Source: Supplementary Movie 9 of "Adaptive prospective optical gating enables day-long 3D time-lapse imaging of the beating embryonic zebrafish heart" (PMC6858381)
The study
The authors develop a light sheet method that uses live brightfield images of the beating heart to trigger one fluorescence image per plane at a chosen heartbeat phase. They compare it with retrospective gating, in which many fluorescence frames are recorded per plane and sorted afterwards.

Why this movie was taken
It belongs to the test of how imaging light affects the fish. Living zebrafish (in the matching experiment, myl7:GFP, 3 days post-fertilisation, held in agarose at 23 °C) received about 2 h of a retrospective-type protocol: laser on continuously during each stack, equivalent to 600 exposures of 2.5 ms per plane, stacks every 5 min. The frames are greyscale, apparently brightfield (near-infrared, 750 nm), with no fluorescent marker shown. One view fills the screen at first; the last frame has black side bars, so the file may join separate clips (unsure). No clock, label or scale bar is visible in the two frames seen; real timing and playback speed are unknown.

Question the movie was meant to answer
Does the heart's beating differ over the course of this imaging protocol, and if so, how?

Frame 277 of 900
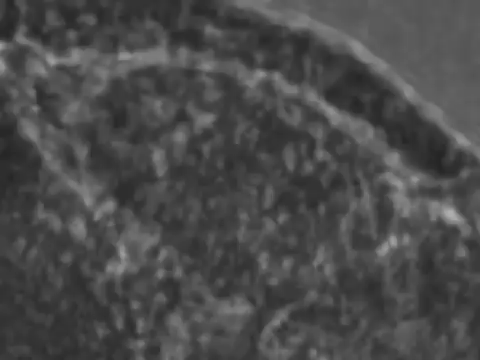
The heart of a living zebrafish larva, probably about 3 days old, has by now been through 20 stacks of retrospective gating, the protocol that keeps the laser on throughout each stack. The title card before this frame says it is sluggish, with reduced ejection fraction and arrhythmia. Its own baseline, frames 51 to 225, shows what it could do: the chamber wall bulged out to its lining and drew back deeply, once every 28 frames or so.

In zebrafish, pacemaker cells ringing the venous inflow start each beat [PMC3473062]; excitation crosses the atrium, pauses at the atrioventricular canal, then sweeps the ventricle. Light absorbed over many exposures could plausibly weaken pacemaker firing, conduction or contraction, for instance through reactive oxygen.

Now a dark wedge of pericardial fluid separates the body wall from a convex boundary, either ventricular myocardium or its lining. The mottled interior is probably blood cells and myocardium, seen by refraction because nothing is labelled. The heart has not collapsed or grossly swollen, so any damage is functional rather than gross. The view has shifted since baseline, so small changes in shape or fluid space cannot be read, and one frame cannot yet show the altered beat.

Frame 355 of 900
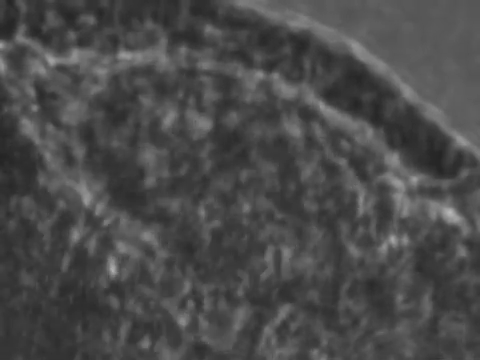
The heart exposed to retrospective gating is beating, but slowly and shallowly. Its pattern returns about every 34 to 35 frames, against 28 at its own baseline, so if both clips play at the same speed the rate has fallen by nearly a fifth. Slower pacemaker firing is the simplest explanation. Simple warming is unlikely, because in other work warming 3-day embryos from 22 to 28 °C doubled heart rate and left wall amplitude unchanged [PMC2291041].

The convex outer boundary hardly moves, so it is probably a lining, with the contracting muscle beneath it. A wall line stands inward from it now, as it did around frames 313 and 347, and lies back against it in between: it recurs once per beat, as expected of a chamber wall drawing in while cardiomyocytes shorten. The inner borders, possibly near the atrioventricular canal, also shift once per beat, but the largest swing is roughly half that at baseline. That agrees with the reduced ejection fraction the authors report, though the plane has shifted and no volume is measured.

The contents rearrange throughout, so blood is still being moved. The pericardial space keeps its width over these beats.

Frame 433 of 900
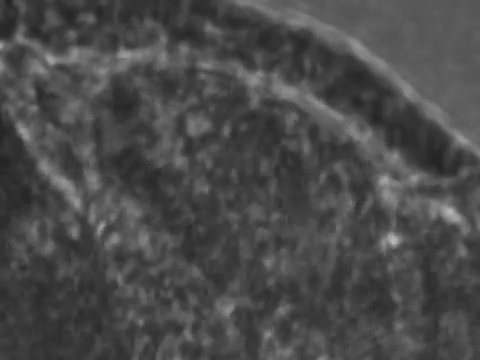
The exposed heart keeps its slow beat, completing just over two more cycles since frame 355, and this moment catches the chamber wall back against its lining. The line that stood inward has merged with the convex boundary into a thicker, brighter band, while the border on the opposite side, near the possible atrioventricular canal, is sharp and has shifted outward. Around frame 420 the reverse held: the line stood off and the opposite border had softened. Because the same pairing recurs one beat apart, it is probably one chamber contracting and relaxing as excitation spreads through coupled cardiomyocytes, not a passing blood cell.

The interval between beats stays near 34 frames, with no dropped or early beat here. The arrhythmia named on the title card is therefore not obvious in this stretch. Intermittent failure could easily be missed: in zebrafish lacking the pacemaker factor Isl1, pauses can last 10 to 20 seconds between beating spells [PMC3473062].

The convex boundary and the fluid space stay put, and the contents still rearrange, so weak pumping continues without visible swelling.

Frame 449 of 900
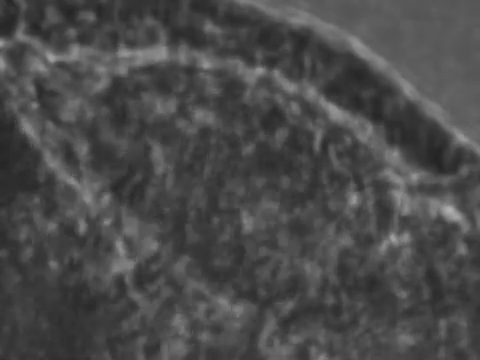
The heart is entering the next stroke, about half a beat after frame 433. Through frame 445 the border near the possible atrioventricular canal holds its place, with a short bright streak at its inner end. By 449 the border has softened and moved toward the interior, the streak has gone, and brighter tissue lies deeper. The same streak and the same softening appeared one beat earlier, so they are tissue moving in the cardiac cycle, perhaps canal lining or a forming valve, and not passing blood cells.

A thin strand is again separating from the convex boundary at 445 to 449, as it did near 415 at the same stage. The paired movement of the two borders therefore holds: both belong to one contraction of the chamber.

Over the whole clip the heart makes about five evenly spaced beats, slower and shallower than the six at its baseline. That supports the authors' sluggish beat and reduced ejection fraction. Their arrhythmia is not visible in these five beats. The pericardial space is unchanged within the clip.

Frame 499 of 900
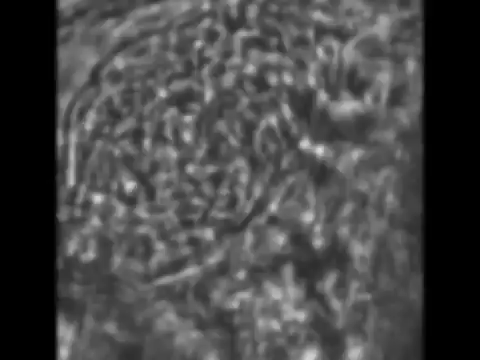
The comparison now turns to the gentler protocol. The title card reads "Hybrid gating, initial appearance"; another movie of this paper uses the same name for the authors' own method, which fires one exposure per plane at a chosen phase of the heartbeat, so the light dose is far lower. This is a different heart or view, and it is the baseline for that low-dose arm. No feature of the retrospectively gated heart should be traced into it.

The heart shows a rounded chamber packed with small refractile bodies, probably nucleated red blood cells, perhaps overlapped by myocardial texture. Closely spaced curved lines skirt its outer side, probably myocardium and pericardial lining, while a dark curved seam on the inner side may mark a chamber wall or the boundary with the neighbouring chamber. The broad, rounded outline would suit filling, when relaxed cardiomyocytes let incoming blood stretch the wall, but one moment cannot establish phase, rate or rhythm. Any effect of light needs a later view of this same heart.

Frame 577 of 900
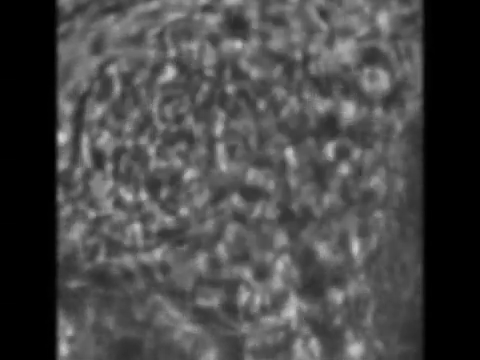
The heart is beating vigorously and regularly, about once every 22 to 23 frames, so three and a half beats pass in this interval. The outer wall reaches its outermost position near frames 519, 543 and 565 and stands fully inward in between, as it does now. This is the reference rate for the low-dose heart.

When the wall is out, a dark seam sharpens around the packed chamber and a bright wall segment rises toward the inner side; around 565 a dark cleft also separates that chamber from a rounded neighbour, probably the other chamber or the outflow region. A few frames later, as at 525, the segment is still visible but the outer wall has already drawn in. By mid-beat these borders dissolve and refractile bodies spread across the former divide.

The simplest explanation is that cardiomyocyte contraction and relaxation swing the walls while blood enters and leaves, one chamber shortening as the other fills, though tissue crossing the focal plane could contribute. The outward wall around 499, 521, 543 and 565 coincides with the rounded outline, which supports reading that outline as a filled chamber. The beats recur without lasting change.

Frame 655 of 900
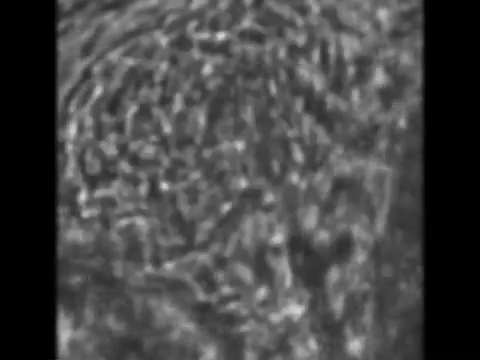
The two compartments appear to fill and empty in alternation, as expected when excitation reaches one chamber before the other. The outer wall bows outward near frames 587, 611, 633 and again now, evenly spaced at 22 to 24 frames, while a dark V-shaped seam bounds the packed inner region. Near 590 that region is also compact and rounded, its inner border drawn away from a flatter zone beyond. At 577 and 603, the outer wall sits farther in and refractile bodies spread across the seam. This probably shows atrial contraction pushing blood into a relaxed ventricle, then ventricular ejection as the atrium refills, though chamber identities remain provisional.

Frames 616 and 642 fall shortly after the wall has bowed out: the inner ledge is still exposed but the outer wall has already drawn in, so they probably catch ejection under way. A simple two-state description therefore misses a stage. Elongated cell streaks now may reflect fast flow. The even spacing fits steady pacemaker firing at this heart's baseline.

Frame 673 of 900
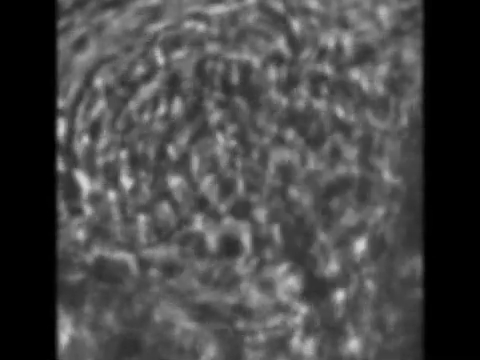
The outer chamber, provisionally the ventricle, runs through about four-fifths of a beat: late filling, quick contraction, a held inward position and the start of refilling. At frames 655 to 657 its wall bows outward and the dark V-shaped seam sharpens around the packed blood cells, fitting the end of filling. By 659 to 661 the inner ledge flattens into a bright line and the wall has already pulled away from its lining, most of its inward travel taking only about four frames. It stays drawn in until about 669, then starts outward again by 671 to 673. Fast inward and slower outward motion is what active shortening followed by passive filling would give.

The seam dissolves from about 663 and refractile bodies occupy the ground beyond it, as expected if the neighbouring atrium refills while the ventricle ejects. The curved layers inside the outer boundary at 673 appear as the wall is moving out, so they more likely mark a relaxing, refilling wall or aligned blood cells than peak shortening. This order strengthens the alternating-chamber reading, though tissue crossing the focal plane could also erase the seam.

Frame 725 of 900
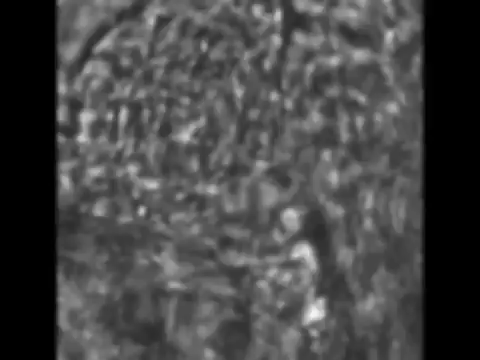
The same low-dose heart is now seen "after 20 stacks" of hybrid gating, with "little change apparent" according to the title card. The shift since frame 673 therefore spans the imaging session and is not part of one beat. If stacks came every 5 min, that is roughly 100 min, the same number of stacks that left the retrospectively gated heart sluggish.

The heart keeps its basic organisation: a rounded chamber packed with refractile bodies, probably blood cells overlapped by myocardium, lies beneath a curved outer wall, with a flatter zone beyond its inner border. A narrow dark gap separates wall from lining, without obvious swelling. The chamber is probably contracted at this moment, which would bring its borders closer together than at 673. Bright rounded bodies line a dark cleft near the possible chamber junction. A cleft was also there at baseline, so it is not new damage, and it looks plainer now probably because the heart or focal plane has shifted slightly.

Preserved anatomy argues against gross injury, but one moment cannot show whether pacemaking, conduction or contraction strength changed; "little change" remains the authors' assessment.

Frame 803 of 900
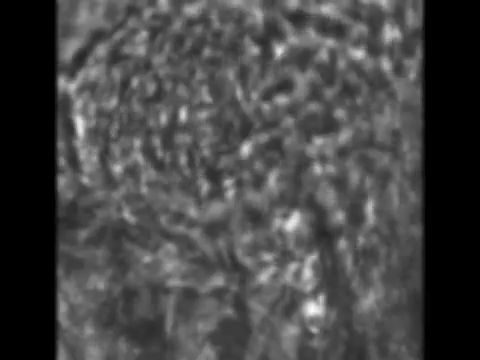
The low-dose heart still beats strongly, with both compartments working in alternation. The outer wall bows toward its lining near frames 739, 763 and 787, evenly spaced at about 24 frames, only some 5 percent slower than at baseline if playback is equal. Its swing at the outer edge is nearly as large as before. At each outward position a dark oblique seam bounds the packed blood cells, forming a V near 790 much like baseline frame 655, which fits late ventricular filling. At 777 the wall stands inward and refractile bodies cross the former seam, fitting ejection while the neighbouring atrium refills. Now the wall is already on its way out again, with several curved layers inside it, as at 673, probably a relaxing ventricle taking in blood.

This repeating pairing of wall and seam suggests that excitation still reaches both chambers in order and that the cardiomyocytes still contract and relax fully, though conduction delay cannot be measured here. The dark cleft and its lowest bright body persist at every moment, so contraction phase alone does not explain how plainly they show; a slightly different plane or heart position is likelier. The steady beat supports "little change".

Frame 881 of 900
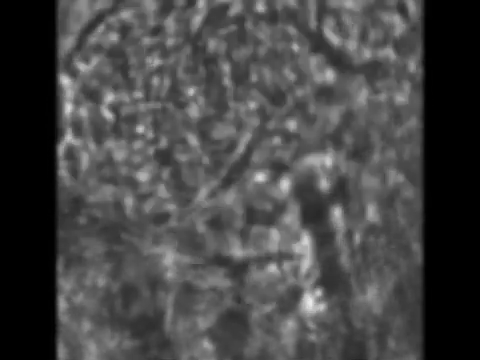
The heart keeps alternating contraction and relaxation at an even pace after 20 low-dose stacks: the outer wall bows out near frames 810, 834, 857 and now, about 24 frames apart. This moment catches late ventricular filling. The wall lies out against its lining, while a dark oblique seam edged by a bright line, perhaps the wall between the chambers, again separates the packed blood cells from the inner compartment. That compartment now shows a sharp, flat lower border, as expected if the atrium has contracted and drawn its wall in.

The other moments fall at different stages. At 842 and 868 the outer wall is drawn in and the seam is absent, fitting ejection. At 829 the wall is moving out with curved layers inside it, as in refilling, and at 855 it is almost fully out just before the seam reappears.

The upper end of the dark cleft is wider around 833, 855 and now, when the ventricle is nearly full, and narrower at 829 and 868, so the beating heart pulls on it, while its lowest bright body stays anchored. Baseline showed the same widening. Evenly recurring full and contracted states argue against failure of excitation or contraction; a small change in stroke volume would not be visible.

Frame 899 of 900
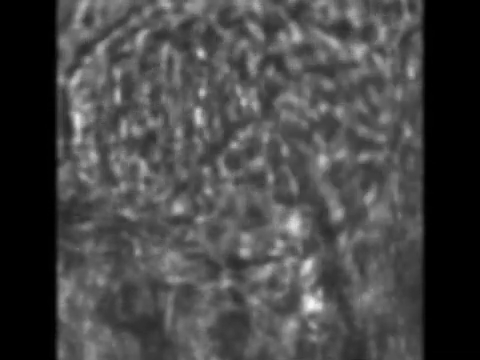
The heart passes from late filling through ventricular contraction and into the next filling. At frames 881 to 883 the chamber is full; by 885 the outer wall has begun to draw in, and blood cells streak along the oblique seam, probably in fast flow as contraction starts. By 887 to 890 the seam breaks up and the atrium's flat lower border loosens, as expected when atrial muscle relaxes and refills. The ventricular wall reaches its innermost position at about 891 to 893 and moves outward again by 895 to 899, when curved layers lie inside it as in earlier refilling. The cleft's upper part narrows as the ventricle contracts, so chamber motion probably reshapes it.

This repeats the baseline order from 655 to 673. Across the whole clip the beats come every 23.6 frames against 22.5 at baseline, evenly spaced, and the outer wall swings almost as far. Atrial and ventricular excitation therefore still appear coordinated, consistent with the authors' "little change". The heart put through 20 stacks of retrospective gating lengthened its beat by about a fifth and lost about half its wall swing, so the lower light dose is a likely reason for the difference.

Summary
A heartbeat couples electrical excitation to contraction. In zebrafish, pacemaker cells ringing the venous inflow start each beat [PMC3473062], excitation crosses the atrium, pauses at the atrioventricular canal, then sweeps the ventricle. The movie compares hearts under two imaging protocols, each before and after 20 stacks.

In the first arm, retrospective gating, the laser stays on through each stack. At the start (frames 51–225) the chamber wall bulged out and drew back deeply, every 28.4 frames. After 20 stacks (277–449) the title card calls the heart sluggish, with reduced ejection fraction and arrhythmia. Its beats came every 34 to 35 frames, the largest wall swing was roughly halved, and the outer boundary hardly moved.

In the second arm, hybrid gating, the authors' low-dose method, the heart beat every 22.5 frames at first (499–673) and every 23.6 after 20 stacks (725–899). In both clips the outer wall bowed out as a seam sharpened (655–657, 881–883), drew in quickly as the seam dissolved, then moved out again (671–673, 895–899). No gross swelling, collapse or arrest appeared in either arm. Absolute rates cannot be stated because playback speed is unknown.

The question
Yes, beating differs over the retrospective protocol. If its two clips play at equal speed, the beat lengthened by about 21 percent, a rate nearly a fifth lower, and wall motion shrank, which agrees with the authors' sluggish beat and reduced ejection fraction. Their arrhythmia is not visible: about five beats after exposure are as evenly spaced as six before, though intermittent pauses would be missed in so short a clip.

Under hybrid gating the beat lengthened by only about 5 percent, stayed regular and kept nearly the same swing at the outer wall, matching the card's "little change apparent".

The contrast fits damage that grows with light dose. The limits are that one heart stands for each arm, focal planes shifted between clips, no volumes were measured, and no unilluminated fish is shown, so time in agarose is controlled only by the hybrid heart.

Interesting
1. The retrospectively gated heart slowed and also contracted less. Simple warming does not fit, since warming 3-day embryos from 22 to 28 °C doubled heart rate without changing wall amplitude [PMC2291041]. Light damage to both pacemaker cells and working myocardium, perhaps by reactive oxygen, fits better (moderate confidence). In other work, pulsed laser injury of the ventricle also lowered both rate and ejection fraction at 2 h, with recovery by 24 h [PMC3819623]. An antioxidant, or light aimed only at the inflow or only at the ventricle, would separate the causes; following the fish for a day would test recovery.

2. In the exposed first heart the convex boundary barely moves while a line beneath it comes and goes once per beat (313, 347–355, 417–425). The boundary is probably a pericardial lining over moving myocardium; a stretch of wall that has stopped contracting is the alternative. Confidence is low. A myl7 reporter with a pericardial label would decide.

3. In the hybrid heart a dark cleft near the possible chamber junction widens as the ventricle fills and narrows as it contracts. It is present both before (565, 657) and after (763, 881), so it is probably normal fluid in the atrioventricular groove, pulled by the beat, and not early oedema (moderate confidence). Labelled myocardium imaged in volume would test this.

